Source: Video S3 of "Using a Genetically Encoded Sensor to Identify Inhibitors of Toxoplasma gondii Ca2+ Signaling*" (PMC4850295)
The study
The authors use genetically encoded calcium sensors in the parasite Toxoplasma gondii to screen a library of 823 kinase-inhibitor-like compounds (ATP mimetics) for ones that alter parasite calcium signalling, then test what selected compounds do to calcium and to parasite behaviour.

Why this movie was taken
It follows living parasites treated with one compound from the screen, Enh1, at 10 µM (label in the opening frame). The parasites are T. gondii strain RH expressing the calcium sensor GCaMP6f, growing inside host cells (human foreskin fibroblasts) that carry no sensor. Single panel, greyscale fluorescence; GCaMP6f gets brighter when calcium in the parasite cytosol rises. A companion movie shows parasites treated with another compound, zaprinast. Scale bar 50 µm. A clock in seconds is printed on the frames and reads 1850 s at the end; the methods give one image about every 10 s for this type of recording.

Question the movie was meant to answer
Does calcium in individual intracellular parasites change during Enh1 treatment and, if so, when, in which parasites and with what time course, and do the parasites stay in place?

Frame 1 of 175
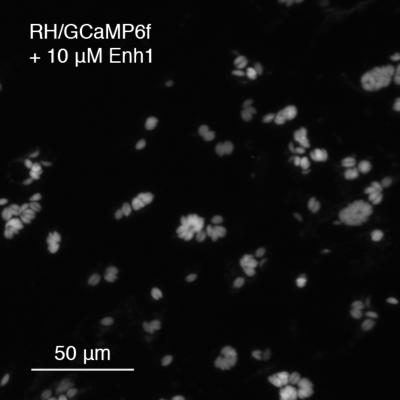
These are Toxoplasma gondii tachyzoites growing inside fibroblasts, each group enclosed in a parasitophorous vacuole within the host cytoplasm. Tachyzoites divide by building two daughters within a mother, so one invader gives two, four, eight and more siblings. The frame shows that range, from single or paired parasites to lobed rosettes and two large, tightly packed vacuoles. The unlabelled host cells stay dark, so the signal reports parasite cytosol.

In other work, resting parasites keep cytosolic calcium low by pumping it into stores and out of the cell. Signalling through cGMP and protein kinase G can release it, activating calcium-dependent kinases such as CDPK1, which drive microneme secretion, motility and egress. Enh1 is known to inhibit CDPK1, but a kinase inhibitor could also act upstream, on calcium itself; this recording tests that.

The parasites appear to be near rest: they are compact, grouped and moderately fluorescent, with no host cell visibly emptied by egress. Some vacuoles are brighter than others, but stacked parasites and differing sensor expression could explain that as well as calcium, so each parasite must be compared with itself over time. The label indicates Enh1 treatment, but one frame cannot show any response.

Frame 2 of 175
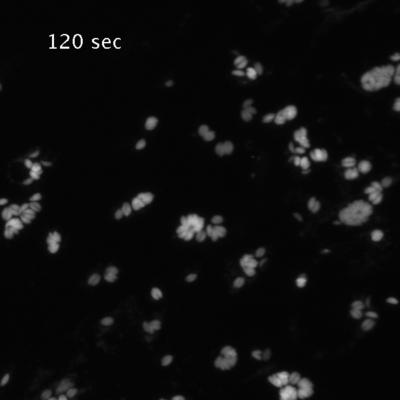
The parasites show no response yet: each keeps its place, shape and GCaMP6f brightness, so there is no sign of a calcium rise, movement or egress.

This match is weak evidence of calm. At one image per 10 s, a clock running from 120 to 1850 s accounts for 174 images, which leaves the labelled opening frame as probably a title made from this same first image. It therefore cannot be read as two minutes of resting calcium. The clock also starts at 120 s without saying whether zero marks Enh1 addition or the start of recording, so the delay from drug to any later response is uncertain.

What this frame does provide is a reference level for each parasite. If Enh1 disturbs calcium, single parasites and the separated members of small vacuoles should show it most clearly, because signals from stacked siblings blend in the large vacuoles.

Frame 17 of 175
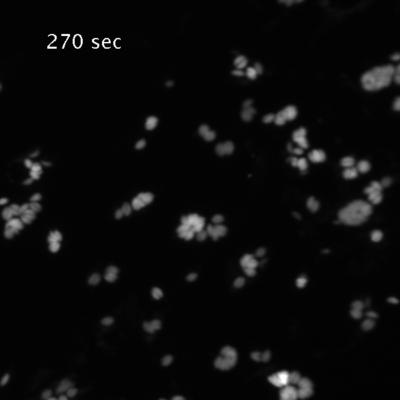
Calcium now rises in two places while the rest of the population stays quiet. In the small upper-left vacuole, the lower member brightens by about half at 240 s and then fades slowly. In a cluster at the lower edge, some tachyzoites brighten little by little and become clearly brighter by 270 s, while those packed against them do not. Focus or illumination would not favour these few cells, so a cytosolic calcium rise is the likely cause, probably through release from internal stores or entry across the plasma membrane. Enh1 may have triggered it, but isolated rises could also be spontaneous. The rise in the cluster is clearest at the end of the interval, so its duration is not yet known.

The brightened parasites stay in place, with no egress. Elsewhere, parasites hold their positions and dim slightly together. Boundaries between siblings also soften, so a small focus shift, perhaps with bleaching, explains the dimming better than falling calcium. The contrast between neighbours shows that exposure to the same medium has not produced a synchronous response.

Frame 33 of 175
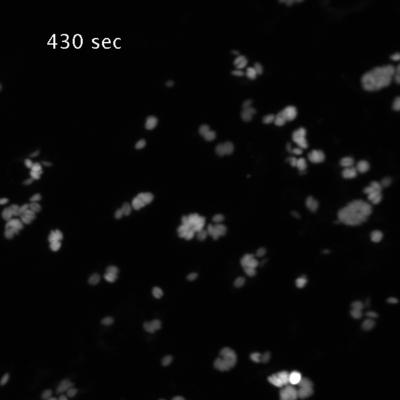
Calcium is now rising in separate parasites at different times, mostly as brief pulses. A small tachyzoite beside one large vacuole is at baseline at 280 s, flares at 290 s, has lost over half its rise by 320 s and most of it by 350 s. A pair elsewhere brightens at 350 s, pulses weakly again at 370 s and settles. Such quick reversal suggests release or entry followed by pumping into stores or out of the cell, with clearance still working.

In the cluster at the lower edge, the tachyzoites that rose first partly dim and flare again at 330 s. In a two-parasite vacuole pressed against them, one member begins to brighten at 330 s and is intense at 340 s; its sibling has joined by 360 s, and both remain high at 430 s. This prolonged rise could mean sustained release or entry, or failing clearance; damage is also possible. Siblings rising within 20 s could be signalling to each other or answering a shared trigger.

Scattered, unsynchronised pulses make a drug effect more plausible, though without an untreated control they could be spontaneous. The responders stay put, so these rises have not led to egress, which would fit CDPK1 inhibition but does not prove it.

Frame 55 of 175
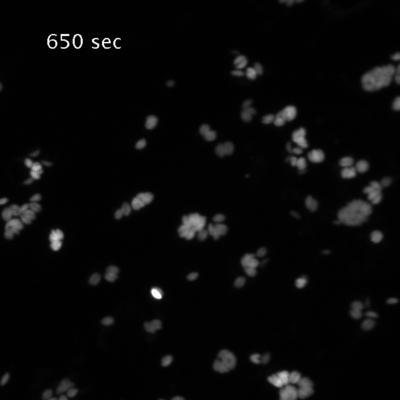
The parasites continue to fire calcium rises one at a time, and the longest rise so far has now reversed. In the lower-edge cluster, the intensely bright pair stays high to about 480 s, then decays slowly, half recovered by about 540 s and close to its earlier level by 650 s. That recovery argues against lasting damage or failed clearance, suggested earlier: its pumps probably caught up once release or entry slowed. Beside it, the tachyzoites that fired first brighten again at 470 s, so calcium signalling can recur there after a partial recovery.

A new responder appears in a small isolated vacuole, where one slender tachyzoite is quiet at 620 s and intensely bright from 630 to 650 s, while the cell beside it seems to stay dim. If they are siblings, sharing a vacuole and drug exposure does not synchronise them, which points to a threshold crossed within each parasite. Another compact vacuole brightens more modestly around 580 s and remains somewhat raised.

Most parasites stay near baseline, and responders keep their places without egress. The latest rise is too recent to tell whether movement will follow.

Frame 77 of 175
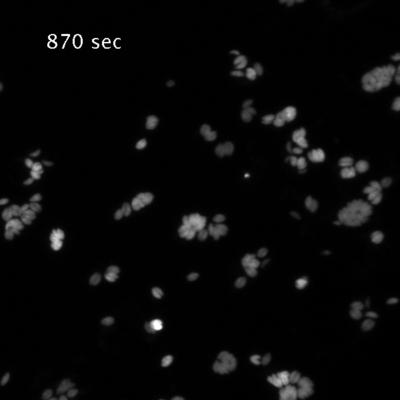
Calcium keeps rising in new parasites and returns in one that has already fired, and one long rise ends without egress. The slender tachyzoite that flared by 650 s fades from about 690 s and is close to its neighbour's level by 760 s. That neighbour stays dim throughout, and the compact pair holds its place, so this pulse produced no visible movement.

In the small upper-left vacuole, the upper member pulses at 670 s and again at 750 s, each time mostly settling within 10 s. A parasite can therefore raise calcium, clear it and do so again within 80 s, so its stores or entry pathway recover quickly.

Other small vacuoles respond in turn. One is bright at 800 and 830 s and fading by 870 s; another is quiet at 820 s, intense at 830 s and mostly back by 870 s. At 870 s one side of a small vacuole is intensely bright while the rest stays dim, again suggesting a threshold within individual parasites. Differences in duration probably reflect how long release or entry outlasts pumping.

A tiny body, dim at 650 s, stays bright from 800 to 870 s; it could be a parasite seen end-on or a damaged one. Most parasites remain near baseline.

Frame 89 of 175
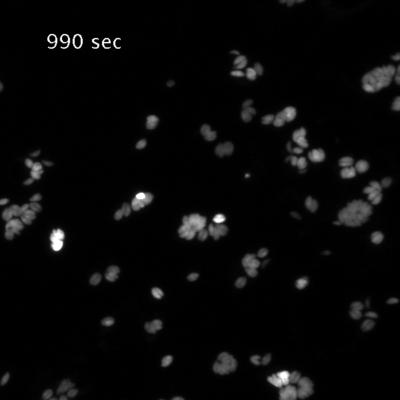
Calcium rises now overlap in several vacuoles, with different time courses. A tachyzoite beside the central rosettes goes from dim at 880 s to intense by 890 s, stays high past 970 s and is falling at 990 s, while its neighbours stay dim. This abrupt onset and plateau suggest regenerative release or entry that pumping overtakes only later, though sensor or camera saturation could flatten the peak. The half-vacuole lit at 870 s instead decays by about 930 s.

In an elongated vacuole, one member flares by 970 s beside quiet siblings, whereas a compact vacuole at the left climbs more gradually from about 910 s, most strongly at one end. The lower-edge cluster brightens yet again from about 930 s, so calcium signalling there is recurrent.

The tiny body has also dimmed, making permanent damage less likely. Even after 80 s of high calcium, the responder has not left its place, so a sustained rise is not sufficient for visible egress here, consistent with blocked CDPK1 but not proof.

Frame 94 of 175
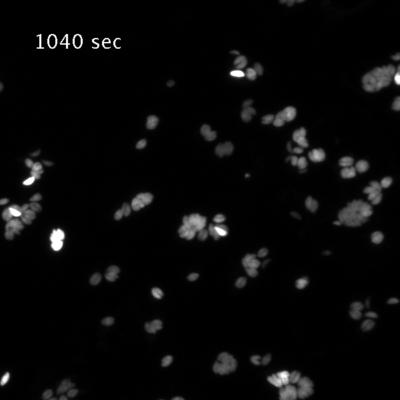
Calcium rises become much more frequent: by 1040 s about seven further tachyzoites in separate vacuoles have flared, most within the last 30 s. A slender one near the top jumps from baseline at 1010 s to intense at 1020 s and stays high. Others follow at the lower left corner, at the left and beside the large right-hand vacuole, then at the right edge and in two clusters at 1040 s. Because these parasites are far apart and their near neighbours mostly stay dim, a shared drift toward threshold is likelier than a wave spreading between cells. Enh1 acting slowly on stores, entry or upstream signalling could cause that drift, but there is no untreated control.

Clearance still works: the elongated vacuole's responder holds to 1010 s, has lost most of its rise by 1020 s and is near baseline by 1030 s, and the one beside the large right-hand vacuole has largely faded 10 s after its peak. The compact vacuole at the left remains bright throughout, suggesting more sustained release or entry there. None of the responders leaves its place.

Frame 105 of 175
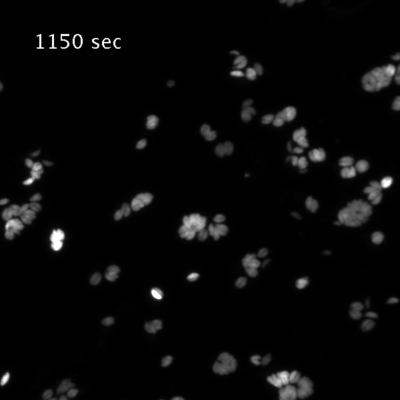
Parasites continue to fire singly, and several earlier responders now fire again. The slender tachyzoite of the small isolated vacuole, intense at 650 s and long recovered, flares at 1130 s and stays intense to 1150 s, again beside a dim partner. The small vacuole next to the large right-hand one, which pulsed at 1030 s, is intense once more at 1150 s. In the upper-left vacuole, the member that pulsed at 670 and 750 s peaks at 1110 s and has largely faded by 1130 s. Repeats in the same few cells suggest lasting differences between parasites, perhaps in store content or release threshold.

The burst near 1040 s does not build into a population-wide rise, which weakens my idea of a steady shared drift; largely independent firing fits as well. Even large vacuoles contain individual responders: one tachyzoite inside the tightly packed right-hand vacuole is bright at 1130 s and near baseline by 1150 s, while its many siblings stay dim. Another, in the lower-left group, is intense from 1070 to 1090 s and then fades.

The slender parasite near the top dims gradually from about 1110 s, suggesting that pumping slowly overtakes release or entry. The compact left-hand vacuole remains bright after more than 200 s. No responder visibly leaves its place.

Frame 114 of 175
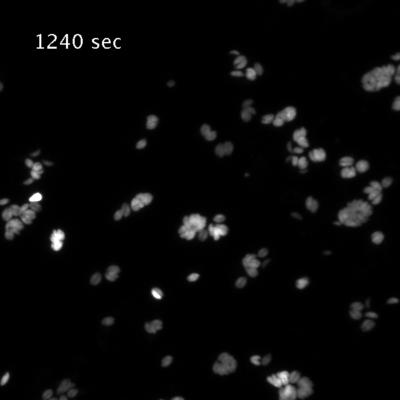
Calcium pulses now look more balanced by recovery: new parasites fire, but about as many earlier responders return toward rest, so activity is sustained rather than spreading. Several pulses are very short. A member of a small vacuole in the upper right is bright at 1170 s and nearly back by 1180 s; another in a nearby vacuole flares at 1180 s and fades by 1190 s. These probably reflect brief release or entry that clearance quickly overtakes, and at 10 s sampling their true peaks may be missed.

In the small rosette beside the central one, two neighbouring siblings each fire twice. The lower one peaks at 1170 s and the middle one at 1180 s; both dim by 1210 s, then the middle one returns at 1220 s and the lower at 1230 s. The middle one had also fired at 1040 s. Each parasite can thus refill and fire again within about a minute. Their shared rhythm hints at a link or a common trigger, though the leader changes.

The slender parasite near the top has now recovered, whereas the compact left-hand vacuole stays bright beyond 300 s. A tachyzoite in the left group flares only at 1240 s. All stay in place, with no visible egress.

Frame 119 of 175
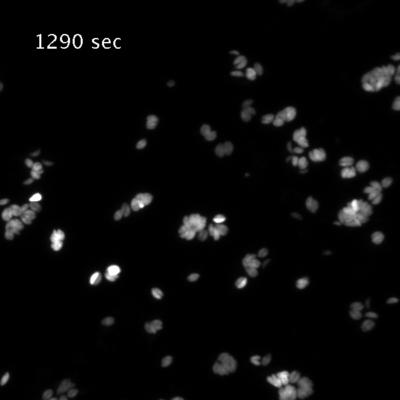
Firing quickens again, this time including sequences inside the large vacuoles. In the upper right one, a tachyzoite at the edge flares at 1270 s and fades over the next 20 s. In the right-hand one, a member is bright at 1280 s and a different sibling at 1290 s. Siblings can remain joined at their basal ends in other work, so some signal might pass between them, but chance is equally possible and most siblings stay dim.

At 1290 s at least four tachyzoites in separate small vacuoles flare within one 10 s step: two in adjacent vacuoles on the left, one above the small rosette and one by the lower-centre group. Clustered timing, as near 1040 s, revives the possibility of a shared influence, though distance argues against direct spread.

Decay remains slow in some cells: one member of a pair dims gradually from 1240 to 1290 s, and the compact left-hand vacuole, though slightly dimmer, is still raised. No responder leaves its place.

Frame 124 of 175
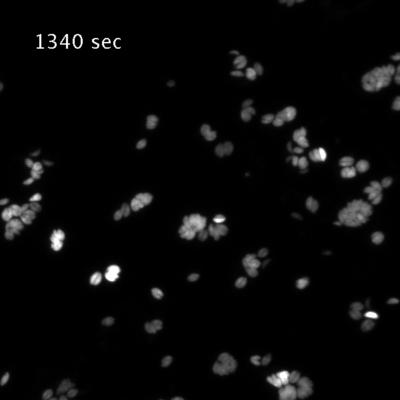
Siblings in two adjacent vacuoles on the left now raise calcium almost together. In each, one side is bright at 1290 s and the other has joined by 1300 s. The smaller vacuole fades from about 1320 s, while its neighbour stays intense to 1340 s. In other work, free GFP spreads between bridged siblings in about a minute but not between vacuoles (PMC5477499). A bridge could therefore carry a signal within each vacuole, but would not explain why both vacuoles start in the same image; a shared host cell or chance would. Coupling is not universal: in the small vacuole above the small rosette, one member stays high for 50 s beside a dim partner.

Firing otherwise remains scattered. The responders in the right-hand large vacuole and by the lower-centre group have lost most of their rise by 1300 s, so clearance there is fast. Brief pulses appear in two groups at 1320 s, and two distant tachyzoites flare abruptly at 1340 s. In the lower-edge cluster, a tachyzoite that has fired before becomes intense at 1320 s and stays so. The compact left-hand vacuole remains raised. All responders stay in place, so even when siblings rise together, no visible egress has followed.

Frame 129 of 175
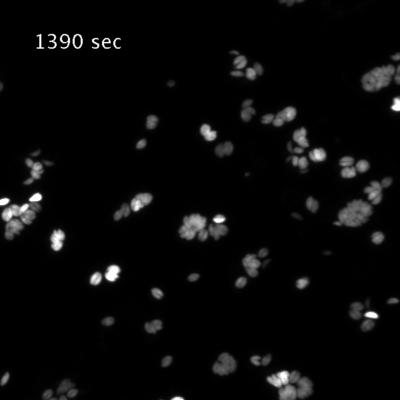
Siblings again fire in sequence. In a small vacuole above the centre, one lobe brightens at 1350 s, the rest has joined by 1360 s, and both remain raised at 1390 s. This strengthens the case for coupling between siblings, though a common trigger remains possible.

In the left-hand group, several tachyzoites, including one at its outer edge and one between the rosettes, flare together at 1380 s. Just above, the tachyzoite that flared at 1240 s and has been dimming becomes intense again at 1390 s. They appear to lie in separate vacuoles, so a shared cytoplasmic bridge is unlikely to explain all of them; a shared host cell or local environment might, as might chance.

Elsewhere, brief single pulses at 1350 and 1360 s fade within one image, showing fast clearance, whereas a slender parasite at the lower right stays intense for the full 50 s. In a compact upper-right vacuole, one sibling has pulsed at 1340 s and another pulses at 1380 s, a lag that fits independent firing. The larger of the two adjacent left-hand vacuoles has now stayed intense throughout for 90 s. Other new rises appear by 1390 s, yet the responders stay in place and none visibly egresses.

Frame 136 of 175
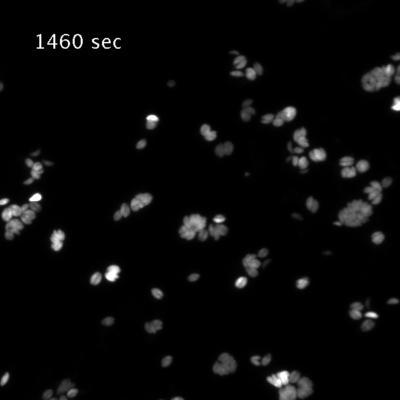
New calcium rises slow to about a third of their recent rate, but many responders recover slowly, so about as many parasites stay raised as before. In the left-hand group, the tachyzoite between the rosettes settles and the one at the outer edge dims, while the neighbour above stays intense for 70 s. Their different decays suggest that, even if a shared trigger started them, each parasite sets its own balance of release or entry against pumping. The larger of the two adjacent left-hand vacuoles is still bright after some 160 s.

In the elongated vacuole left of the central rosette, one member is bright at 1390 s and settled by 1400 s; a different sibling peaks at 1430 s and fades by 1450 s. That lag fits independent firing better than rapid coupling. In the pair beside it, only the inner member pulses, at 1410 s. In a compact vacuole at the lower right, one part flares at 1420 s and a neighbouring sibling peaks more weakly by 1450 s.

The tachyzoite above the small rosette and the slender one at the lower right dim slowly without reaching baseline. By the lower-centre group, a vacuole fires at 1440 s and remains raised, and an upper-left sibling flares only at 1460 s. No responder leaves its place.

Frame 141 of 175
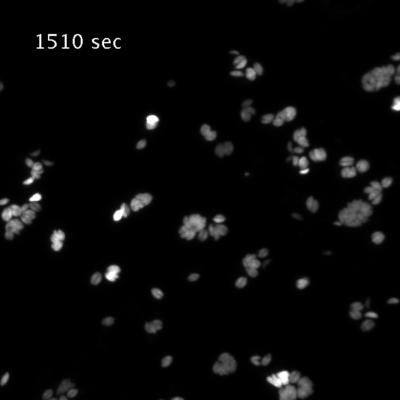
Calcium firing picks up slightly, and siblings fire in sequence in another vacuole. In the pair beside the elongated vacuole, the inner member brightens at 1470 s and peaks near 1480 s. The outer one is rising by then, becomes intense at 1490 s and stays so as the first fades. In the upper-left vacuole, the lower side also climbs gradually beneath its bright sibling. These lags fit signal passing between siblings, although independent release or entry under a shared trigger remains possible. The inner member had pulsed alone at 1410 s without rousing its partner, so one sibling's rise is not always enough; it also shows that a parasite can fire again within about a minute.

At 1480 s, two slender tachyzoites in distant groups flare and remain raised at 1510 s, while a member of the elongated vacuole pulses and settles within 10 s. Clearance continues elsewhere: the vacuole by the lower-centre group dims towards baseline, but the left group's intense tachyzoite has now stayed high for 120 s and one in the lower-edge cluster for nearly 200 s. All responders hold their places without visible egress.

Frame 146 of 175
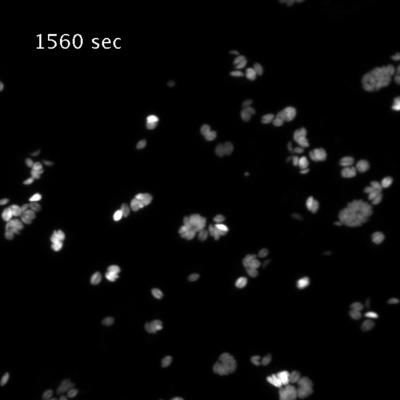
Calcium firing continues by turnover, with new responders replacing fading ones, and siblings range from firing together to firing alone. In the small vacuole below the lower-centre group, which had dimmed since its rise at 1440 s, both halves are intense again by 1520 s, then decline together. In a two-parasite vacuole left of the large right-hand one, only one member flares at 1530 s and fades slowly while its partner stays much dimmer. If siblings do share signals, the link therefore does not always carry them, or the partner stays below threshold.

Onset also varies. One tachyzoite in the small rosette jumps to intense at 1540 s and holds, as expected of regenerative release or entry, whereas an isolated vacuole to the lower right climbs over 20 to 30 s up to 1560 s. The slender lower-right parasite, raised earlier, flares again at 1560 s, so its stores have probably refilled.

Both slender parasites that rose at 1480 s have settled, but the outer member of the left-centre pair remains high after 70 s, and the larger of the two adjacent left-hand vacuoles is only slowly dimming after more than 250 s. No responder visibly egresses.

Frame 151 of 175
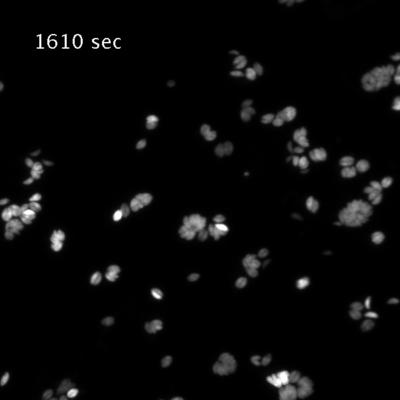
Individual parasites can discharge calcium, partly recover and fire again. In the small rosette beside the central one, the tachyzoite that was intense at 1560 s has lost about half its rise by 1600 s, then flares again at 1610 s in the same place. Its release or entry pathway recovers within tens of seconds, before calcium is fully cleared. In the small isolated vacuole, the slender tachyzoite that fired at 630 and 1130 s rises again from 1590 s, this time gradually, while its partner stays dim. The lower-left group's earlier responder, intense near 1070 s, also returns at 1580 s. Such loyal responders suggest stable differences between parasites.

New firing remains scattered: a tachyzoite by the upper right large vacuole is bright at 1580 s, and a member of the right-hand large vacuole pulses at 1600 s and settles within 10 s. One inside the left group flares at 1600 s and stays intense, with its siblings beginning to brighten.

Long rises are ending by slow decay, including the left group's upper tachyzoite after about 200 s and the larger left-hand vacuole, but the outer member of the left-centre pair stays intense. All hold their places without visible egress, even after repeated firing.

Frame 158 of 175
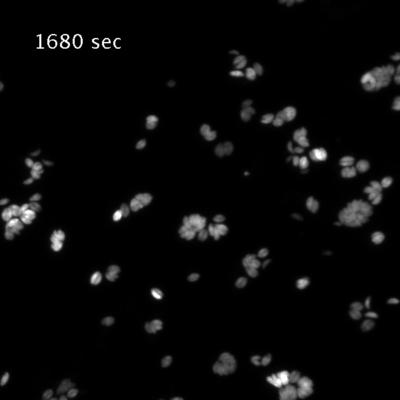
Neighbouring siblings still discharge calcium independently, and the same small-rosette tachyzoite ends its second pulse, fading after 1630 s and close to its siblings by 1680 s. Its clearance therefore still works after repeated firing. The larger left-hand vacuole, raised as a whole since 1300 s, has also recovered by 1680 s, after more than six minutes.

In the upper right large vacuole, one tachyzoite at the end jumps to intense by 1620 s, then decays slowly and is still raised at 1680 s, while most packed siblings stay dim. In the right-hand large vacuole, a member pulses at 1620 s and is near baseline by 1630 s. In the lower-edge cluster, a tachyzoite quiet until now flares at 1660 s and is half recovered within 20 s, while another there remains intense. Those contrasts fit parasites differing in how long release or entry outlasts pumping.

The left group's new responder stays intense as its siblings climb slowly. A compact vacuole in the upper right rises again from 1670 s and is bright at 1680 s.

Elsewhere, the small vacuole by the lower-centre group flares at 1620 s and declines. The outer left-centre parasite has stayed high for about 190 s. None visibly egresses.

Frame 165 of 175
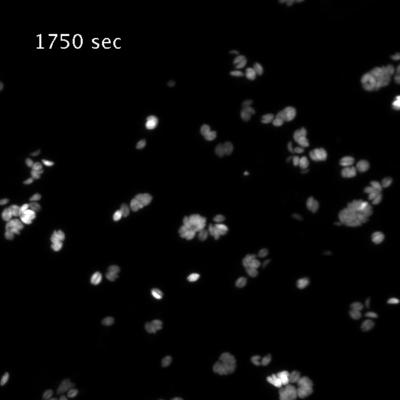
Calcium spreads slowly through one vacuole while most firing stays asynchronous. In the left group, the tachyzoite that flared at 1600 s is still intense, and its siblings have climbed steadily until the whole vacuole is bright by 1750 s. Recruitment over some 150 s could mean slow passage of calcium or a messenger through shared bridges, or a trigger reaching each sibling separately.

In the upper-left vacuole, the upper member pulses modestly at 1720 s and its sibling flares at 1750 s, a 30 s lag. In the right-hand large vacuole, one member pulses at 1700 s and a different sibling at 1750 s, with quiet images between, which favours independent firing over rapid coupling.

Elsewhere, a slender tachyzoite in the upper-left group is dim at 1700 s, bright at 1710 s and still raised at 1750 s. An isolated small vacuole between the left-centre and lower-centre groups, which had fired near 1160 s, is intense by 1730 s, as is one at the right edge by 1740 s. The small-rosette tachyzoite fires a third, weaker time at 1700 s.

The compact upper-right vacuole dims within 10 s of its peak, so clearance there is quick. The outer left-centre parasite dims only slightly after about 260 s, suggesting persistent release or entry or weak pumping. None visibly egresses.

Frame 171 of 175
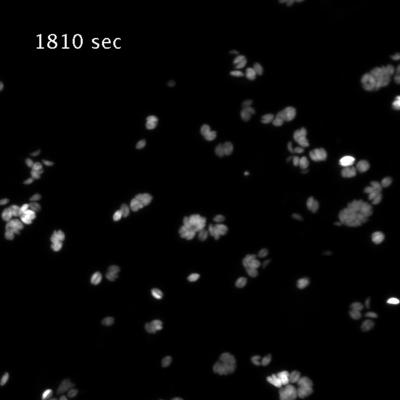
Siblings can fire far apart in time even while one is still active, which weakens the case for rapid coupling. In the upper part of the group above the right-hand large vacuole, one tachyzoite flares at 1760 s and stays high; the cell pressed against it remains dim until 1810 s, when both are intense. A 50 s lag fits independent release or entry, or a very slow influence between them; the pairs that fired within 10 to 20 s may still differ.

A slender parasite at the right edge, already slightly raised, becomes intense at 1770 s and holds that level, as regenerative release or entry would. A new responder appears in the lower-left corner at 1810 s. The left group's vacuole stays bright throughout.

Clearance keeps pace elsewhere: the large-vacuole pulse is gone by 1760 s, while the upper-left vacuole's lower member, which flared at 1750 s, declines over about a minute. The outer left-centre parasite is dimming at last, so its pumps are not wholly disabled. None visibly egresses.

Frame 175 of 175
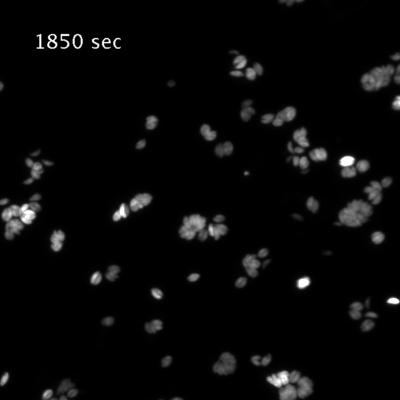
The parasites are still discharging calcium one by one as the recording ends. The isolated lower-right vacuole, which climbed near 1560 s, turns intense on one side at 1830 s and throughout by 1840 s, staying high at 1850 s. It has fired again, with siblings probably joining within 10 s. A right-hand large-vacuole member pulses at 1840 s and mostly settles within 10 s, whereas a top-group tachyzoite that flares at 1830 s has lost only about half its rise by 1850 s.

At 1850 s a small-rosette member flares, and the inner left-centre parasite fires a third time, about 370 s after its last pulse, as its long-raised partner fades. The adjoining tachyzoites in the group above the right-hand large vacuole and the slender one at the right edge remain intense. So does one in the lower-edge cluster, now high for more than 500 s without leaving.

Over the whole recording, calcium signalling was asynchronous, mostly reversible and often repeated by the same parasites, with no visible egress. That fits Enh1 disturbing calcium control while blocking CDPK1-dependent egress, but without an untreated control, neither is proven.

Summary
Toxoplasma tachyzoites keep cytosolic calcium low by pumping it into stores and out of the cell. In other work, calcium release activates kinases such as CDPK1, which drive secretion, motility and egress. Here, GCaMP6f reports calcium in parasites held in vacuoles inside unlabelled fibroblasts. The first clear rises came at 240 s in the upper-left vacuole and by 270 s in the lower-edge cluster. Until about 870 s there were fewer than four new rises a minute; afterwards there were roughly 6 to 30, with bursts near 1040, 1290 and 1380 s. The number of parasites raised at once climbed from a few to about 12 to 17 between 1380 and 1640 s, then fell to about 6 to 11. Most parasites were near baseline at any moment, so there was no lasting, population-wide rise. Some rises lasted one image; others lasted minutes, and one in the lower-edge cluster outlasted 500 s. Recovery shows that clearance generally worked. Even these parasites stayed put, so rising calcium was uncoupled from visible egress. CDPK1 inhibition by Enh1 could explain this, as could store depletion, but neither was tested.

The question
Yes: calcium changes in individual intracellular parasites during Enh1 treatment, and the responders stay in place. Rises are scattered across small vacuoles, rosettes and both large vacuoles, often in one sibling only. They begin by 240 to 270 s (frames 14 and 17), are commoner after about 1000 s (frames 94, 119 and 129) and continue to the end (frame 175). Their time courses range from single-image pulses (frame 114) to rises of minutes (frames 146 and 165), and many parasites fire again (frames 105 and 151). Every parasite group present at the start is still there at the end. The companion zaprinast recording looks quite different: the parasite groups there brighten almost together within about 60 s, and most have dispersed within two to three minutes. That shows what coupled calcium and egress look like with this sensor, but it is not an untreated control. The movie answers when, where and how clearly, but cause only partly: spontaneous rises are not excluded, drug addition is not marked, bright cells saturate, and 10 s sampling misses fast kinetics.

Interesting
1. Siblings sometimes fire in sequence, as in two adjacent left-hand vacuoles at 1290 to 1300 s, while the left group's vacuole filled over about 150 s and other siblings never joined. In other work, cytoplasmic bridges let GFP pass between siblings in about a minute, but not between vacuoles (PMC5477499). Bridges might carry a signal, or a shared trigger might act. Confidence in coupling is low. Test it by uncaging calcium in one sibling and imaging its neighbours, with and without intact bridges.

2. The same parasites fire repeatedly. The slender tachyzoite of one small vacuole rose at 630, 1130 and 1590 s while its partner stayed dim; the upper member of the upper-left vacuole pulsed at 670, 750, 1110, 1460 and 1720 s; one small-rosette tachyzoite fired at 1540, 1610 and 1700 s. Stores or entry pathways probably recover between pulses, and some cells may have a lower threshold. Confidence is high for repetition, low for its source. Test it with faster imaging in calcium-free medium after permeabilising the host, and with a store-calcium sensor.

3. Clearance time varies widely: some pulses end within 10 s, one left-hand vacuole took more than six minutes to recover, and a lower-edge tachyzoite stayed high for over 500 s. Cell-cycle stage, store content or pump activity might differ. Confidence is high for the variation, low for the cause. Test it with a ratiometric sensor plus a cell-cycle marker, and by perturbing calcium pumps.

